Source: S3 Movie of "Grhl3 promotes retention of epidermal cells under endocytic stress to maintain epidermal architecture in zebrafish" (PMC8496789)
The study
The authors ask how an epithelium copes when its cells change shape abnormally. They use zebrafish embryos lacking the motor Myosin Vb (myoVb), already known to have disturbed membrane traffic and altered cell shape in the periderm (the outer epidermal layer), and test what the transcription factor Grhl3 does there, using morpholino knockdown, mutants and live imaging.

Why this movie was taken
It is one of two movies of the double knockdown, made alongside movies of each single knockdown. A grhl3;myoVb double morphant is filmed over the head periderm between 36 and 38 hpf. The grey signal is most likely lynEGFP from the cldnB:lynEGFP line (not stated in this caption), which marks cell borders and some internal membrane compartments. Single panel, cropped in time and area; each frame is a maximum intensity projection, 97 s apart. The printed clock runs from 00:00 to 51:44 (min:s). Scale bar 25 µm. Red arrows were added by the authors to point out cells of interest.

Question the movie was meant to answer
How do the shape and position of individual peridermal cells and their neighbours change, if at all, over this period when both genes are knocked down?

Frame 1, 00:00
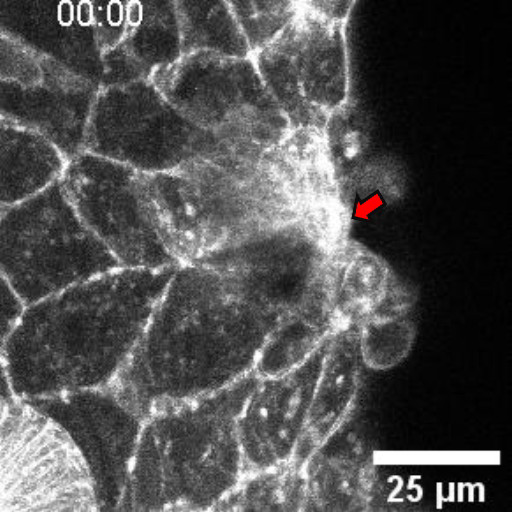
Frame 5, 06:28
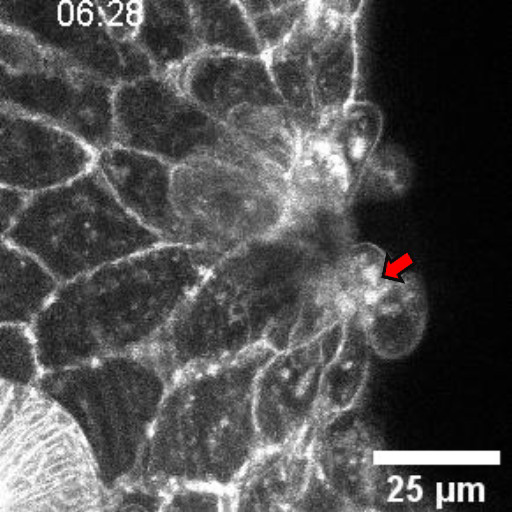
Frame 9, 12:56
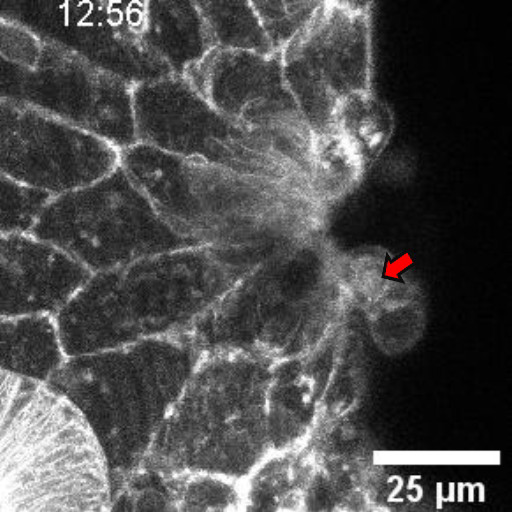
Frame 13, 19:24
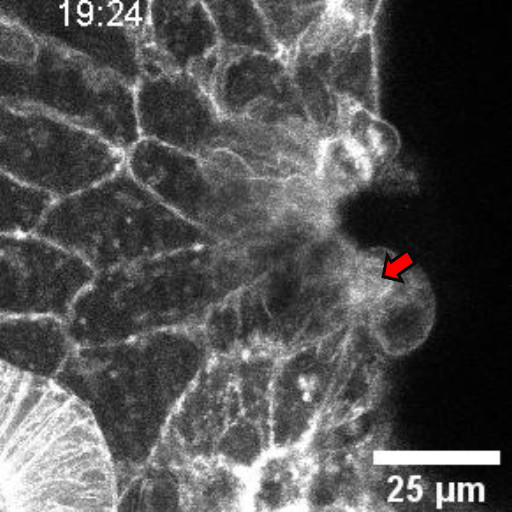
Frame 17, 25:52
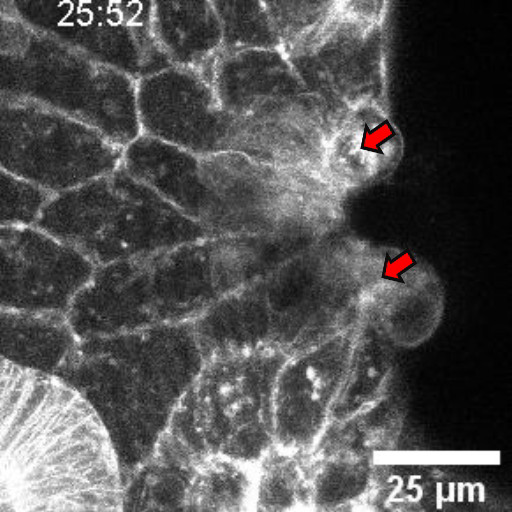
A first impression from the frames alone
Loss of one contracted margin cell coincides with fast, lasting convergence of several cell rows on a notch. The dense membrane patch at the margin weakens between 01:37 and 03:14 and is replaced by a dim space, then by a notch by 11:19. Over the same minutes interior borders are drawn toward the two flanking foci, and the arrangement does not recover later. An intact sheet would be expected to close over an extruding cell; here the defect stays open for the remaining 40 minutes. This suggests that contraction and removal are uncoupled from gap closure in the double morphant. Whole-head drift adds to the motion, and no departing body is seen, so retraction is possible.

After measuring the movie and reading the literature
Skin moves toward shed-cell site; sealing defect undecided
In one fish embryo with two skin genes knocked down, a bright edge cell that the authors marked as leaving disappears while nearby skin shifts about 8-10 micrometres toward the spot; in the one companion movie of the same knockdown, the one pit that could be followed shrank tenfold and then widened again, so whether sealing itself is faulty cannot be decided.

The claim cannot be decided from these movies. The necessary tests, namely depth stacks, cutting of borders and closure times in matched controls, are unavailable.

When a skin cell is pushed out, neighbours normally crowd in and seal the site. The first reader saw a contracted cell vanish at the head margin of a grhl3;myoVb double knockdown, the skin draw in, and a notch remain, and suggested that removal is uncoupled from sealing.

One such event is present in one S3 movie. The patch falls from about 209 to 63 grey levels over frames 1-5 with the rest of the image steady; a dim film remains until frame 7. The sheet slides fastest at frames 3-4 and has almost stopped by frame 12. Points 16-83 µm away shift 7.5-10 µm toward the notch on average. Rigid in-plane motion does not explain it.

Several measurements count against a simple story. The shift does not fade with distance, the lens rises at the same time, and a roll of the domed head fits moderately well. Converging borders exist in frame 1. The notch deepens only to frame 8, then its floor moves outward, and the late frames are hazy. No departing body is seen.

S2, of the same knockdown, shows a site face-on. The single pit I could follow shrinks from 18.3 to 1.8 µm2 in about 6.5 minutes, agreeing across three thresholds, so closing movement does occur. It then widens to about 12 µm2 and is still open at frame 19, some 23 minutes after it appeared. That is longer than the roughly 10 minutes published for induced apical extrusion in this tissue, which counts in favour of a lasting defect. But cells beside it round up and leave in the same minutes, so failed sealing and renewed disturbance cannot be separated. The large tear that ends S2, about 286 µm2, does not grow from this pit: another cell area darkens and then joins the slit.

I saw no such gap in the frames viewed of S4, S5 and S8. Each is one movie chosen by the authors, and S5 has no extrusion to test.

The paper already describes a possible extrusion cascade and counts rosettes; it links loss of cells to weak E-cadherin adhesion. I found no gap area, closure time or tissue slide in its text passages or Figs 4-7, S1, S3 and S4. What is left is a lead from one pit: closing can begin and still not finish. Gap areas timed in several embryos per genotype, with depth stacks, would test it.

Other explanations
1. 3D roll or mounting shift as the main cause of the slide, about 30%. For: the lens rises in frames 1-7 and stops as the sheet slows; displacement is as large far left as nearby; a roll model with free height leaves 5.6-7.3 px of 41-52 px. The test is weak because height is free. Against: later lens drift brings little sideways sheet motion; the margin cells remain in view; onset matches patch loss.

2. True sealing failure, independent of further extrusions, about 20%. For: dent at S3 frame 33; S2 pit unclosed for about 23 min; S2 tear present when the movie ends. Against: the pit first shrinks tenfold; neighbouring cells are being extruded at both sites; the tear is seen black for only three frames; a projected dent is not a hole.

3. The bright cell relaxed or moved in depth and did not leave, about 20% for the loss itself (may coexist with the others). For: no body seen, film lingers. Against: the authors mark an extrusion.

4. Elastic recoil after release: movement is toward, not away from, the site, so disfavoured.

5. Bleaching, gain, repeated frames: excluded for frames 1-33.

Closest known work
Nearest: PMC8496789 (source, opened): same events, called an extrusion cascade, with rosettes; gap area and slide are not measured in what I read.

PMC10328535 (opened): zebrafish periderm, induced apical extrusion, closure around 10 min. Same tissue; differs in single induced deaths and no knockdown.

PMC5665469 (opened): zebrafish gastrula, actomyosin ring of neighbours tightens until a laser-killed cell is extruded.

PMC11472926 (opened): fly larval epidermis, less endocytosis and EGFR signalling gives clustered apoptosis with sealing intact; it cites transient gaps after artificially induced deaths in pupal thorax (Valon 2021, not opened).

PMC5730563 (opened): grhl3 mutant zebrafish rupture before the end of epiboly.

PMC11525174 (abstract only): monolayers rupture under stretch.

Left as new: in one S2 pit, timed shrinkage followed by widening without closure; in one S3 event, the measured shift. Both are descriptive.

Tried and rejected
My first reading, that the S2 pit itself grew into the large tear, was dropped after a check: the tear starts in a separate darkening cell area and merges later. My stronger verdict, that sealing failure is 'not supported', was also relaxed because the pit stays open about 23 min. A second S2 site at the lower right could not be followed as one object. Fixed thresholds of 25-40 missed the small pit and 65 picked up dark cells; local tracking at 60, 70 and 80 agrees. The first margin trace and scale-bar measurements failed and were redone. In-plane rigid motion was rejected; 3D roll was not. S5 motion check, first 40 steps: spread 0.4-1.0 px, against up to 5.7 in S3 and 12.6 in S2.

